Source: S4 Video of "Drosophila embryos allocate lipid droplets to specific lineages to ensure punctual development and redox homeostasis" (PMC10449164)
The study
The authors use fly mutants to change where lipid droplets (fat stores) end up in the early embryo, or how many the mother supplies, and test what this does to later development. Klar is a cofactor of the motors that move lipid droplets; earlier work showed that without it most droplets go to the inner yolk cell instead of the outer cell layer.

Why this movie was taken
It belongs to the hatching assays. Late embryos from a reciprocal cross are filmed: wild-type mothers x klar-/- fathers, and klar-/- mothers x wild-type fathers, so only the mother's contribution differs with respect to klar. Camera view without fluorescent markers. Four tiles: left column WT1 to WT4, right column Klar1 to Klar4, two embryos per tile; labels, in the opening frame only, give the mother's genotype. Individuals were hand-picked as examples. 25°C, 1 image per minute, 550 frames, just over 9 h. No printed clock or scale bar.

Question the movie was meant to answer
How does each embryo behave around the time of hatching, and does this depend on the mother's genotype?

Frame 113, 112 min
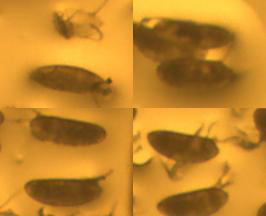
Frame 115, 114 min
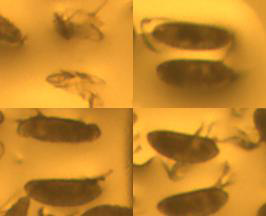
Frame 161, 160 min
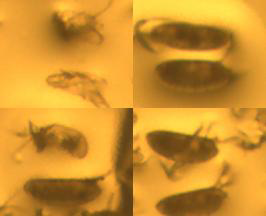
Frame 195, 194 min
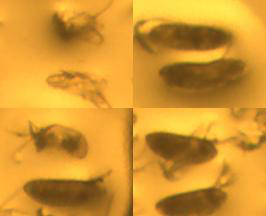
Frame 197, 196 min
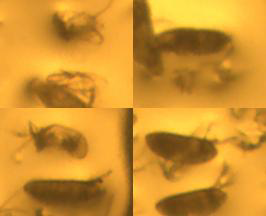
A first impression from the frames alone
Uninterrupted exits look slower in the two larvae from klar-/- mothers (5-6 min) than in those from wild-type mothers (2-3 min). My summary said exit durations overlap between groups, but that overlap rests only on WT3, whose 7 min include slipping back and restarting. WT3's second push lasted about 3 min (117-120 min), WT1 and WT2 took about 3 min each, and WT4 about 2 min. Klar2 (191-196 min) and Klar4 (215-221 min) took 5 and 6 min with no slip-back seen. If real, the maternal contribution would affect pushing force, shell opening or body bulk as well as the time hatching starts. A weaker push, less available energy or a bulky yolk-filled gut are guesses. There are only six hand-picked exits, sampling is 1 min, and leaving out WT3's first attempt is a post hoc choice.

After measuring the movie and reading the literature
Two klar-mother larvae linger half-out while hatching
In this film 2 of 2 larvae that hatched from klar-mutant mothers took 5 and 6 minutes from first bulge to empty shell, against 2 to 3 minutes for 3 of 4 larvae from normal mothers, but the fourth took 7 minutes over two tries, so these six hand-picked hatchings cannot show that the mother's genotype is the cause.

The test that would settle this, a blind-scored series of many exits, cannot be run: no other movie of the paper shows hatching, and only six larvae leave their eggs here, four from wild-type and two from klar mothers. The tests that could be run do not establish a group difference.

A fly larva leaves the egg in two visible steps: the head breaks through the front of the shell, then the body slides out. Scored frame by frame, WT1 and WT2 take 3 min from first bulge to empty shell and WT4 takes 2, while Klar2 takes 5 and Klar4 takes 6. WT3 takes 7: head out at 113, back in at 115, gone by about 120. So 2 of 2 klar exits are longer than 3 of 4 wild-type exits, and the fourth is the longest of all. Counting it in full gives p=0.40; counting only its second push gives 0.067, the lowest value possible with four against two.

Dropping WT3's first try is not even-handed, because Klar4 also steps back: its protruding area falls from 408 to 298 pixels at 217. Restarting the clock for both gives 4 and 5 min for the klar larvae against 2 to 3, or 2 to 4 if WT3 restarts at 116, when a crawling larva hides its head; p is then 0.067 or 0.27.

What is seen and survives changes of method is where the time goes. Klar2 and Klar4 sit for three or four frames with the head out and the tail still near the back of the shell. Once the tail moves, all six larvae are gone within one or two minutes, with no group difference. Repeated frames and one-minute sampling do not produce the contrast; egg sharpness is unlikely to.

The paper already says embryos from klar mothers 'struggle with hatching', and that the lipid-deprived mutants contract for longer before the shell opens. It records a time post laying for each embryo, and Figs 3, 4 and 7 do not plot exit time. It is the nearest known paper; only the exit timing and the pause remain new, and I found them in no other paper.

My judgement: the contrast is in these pixels, but variation between individuals plus selection explains it better (about 70%) than a maternal effect on exit (about 15%). Push strength, energy supply and gut bulk during exit are untested. The claim covers these six larvae only.

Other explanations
1. A real maternal effect on exit (weaker push, less usable fat, or a gut bulky with unused droplets). About 15%. For: the paper shows leftover fat in klar embryos at Stage 16 (Fig 3A-C) and longer hatching contractions in all three mutants; 2 of 2 klar exits show the head-out pause. Against: n=2; best possible p=0.067; the final slide is no slower. Force, gut width and energy during hatching are untested. Fig 7I shows similar membrane-potential (TMRE) readings in wild type, Jabba and dPLIN2 embryos at Stage 14-16, which gives no support to an energy shortage, though klar is not plotted and the stage is earlier.

2. Local mechanics (orientation, neighbours, where the shell tears). About 12%. For: Klar2's head goes into the gap beside Klar1 at 193-194 before swinging out; a crawling larva touched WT3 during its successful push (116, 118). Against: no direct sign that anything held Klar2 or Klar4.

3. Bulge merely easier to see in the klar eggs. About 3%. Against: anterior edge sharpness and contrast overlap only in part but do not separate cleanly (maximum edge 34.7, 31.3, 22.4, 26.6 for WT1-4; 38.4, 31.6 for Klar2, Klar4), and the >=5% onset keeps the order. Partly for: WT3 and WT4 have the softest edges, and WT4's appendage lies over the exit site, so a small early bulge could be missed there.

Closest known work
Nearest: PMC10449164 (opened), the source paper: same cross and film, reporting delayed hatching and prolonged contractions. Left as new: only the timing of the exit itself and the head-out, tail-in pause, in 6 exits.

PMC11703037 (opened, passages): Anopheles embryos from mothers with impaired fat mobilisation develop but fail to hatch. Same idea of maternal lipid being needed for hatching; other species, no exit timing in the passages read.

PMC5054588 (opened, passages): imaging of time to hatch in 43 fly strains; exit not timed in the passages read.

PMC2877730 (opened, passages): states that amontillado is needed for hatching, citing Siekhaus and Fuller 1999 (not opened); no exit duration in the passages.

All ten permitted searches were not needed; the nine run gave no paper timing Drosophila bulge-to-exit by maternal lipid state. They cover titles and abstracts of open papers only.

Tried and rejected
Repeated frames as the source of the timing: no identical consecutive frames. Sampling error alone: rejected for the first reader's rule. Loose onset rule: >=5% front advance keeps the order. My first Klar2 tracking crop cut off the top of the egg; four crop heights, three of them clear of the outline, gave the same trace. Earlier missed bulges: anterior zooms of the last 36 min before exit in Klar2 and Klar4 show none, although the Klar2 zoom was cut at the top and is blurred; brief peaks in dark area that I could match to overview frames are crawling larvae. High stretches in WT1 before about 75 min and Klar2 before about 124 min reflect a changed image baseline and were not used. Klar1 and Klar3 show no opening in 16 sampled frames each and add no exit times. Counting Klar2's dip at 194 (8 to 7%, 284 to 268 px) as a restart would remove the difference (p=1.0), but I reject it as within measurement noise.

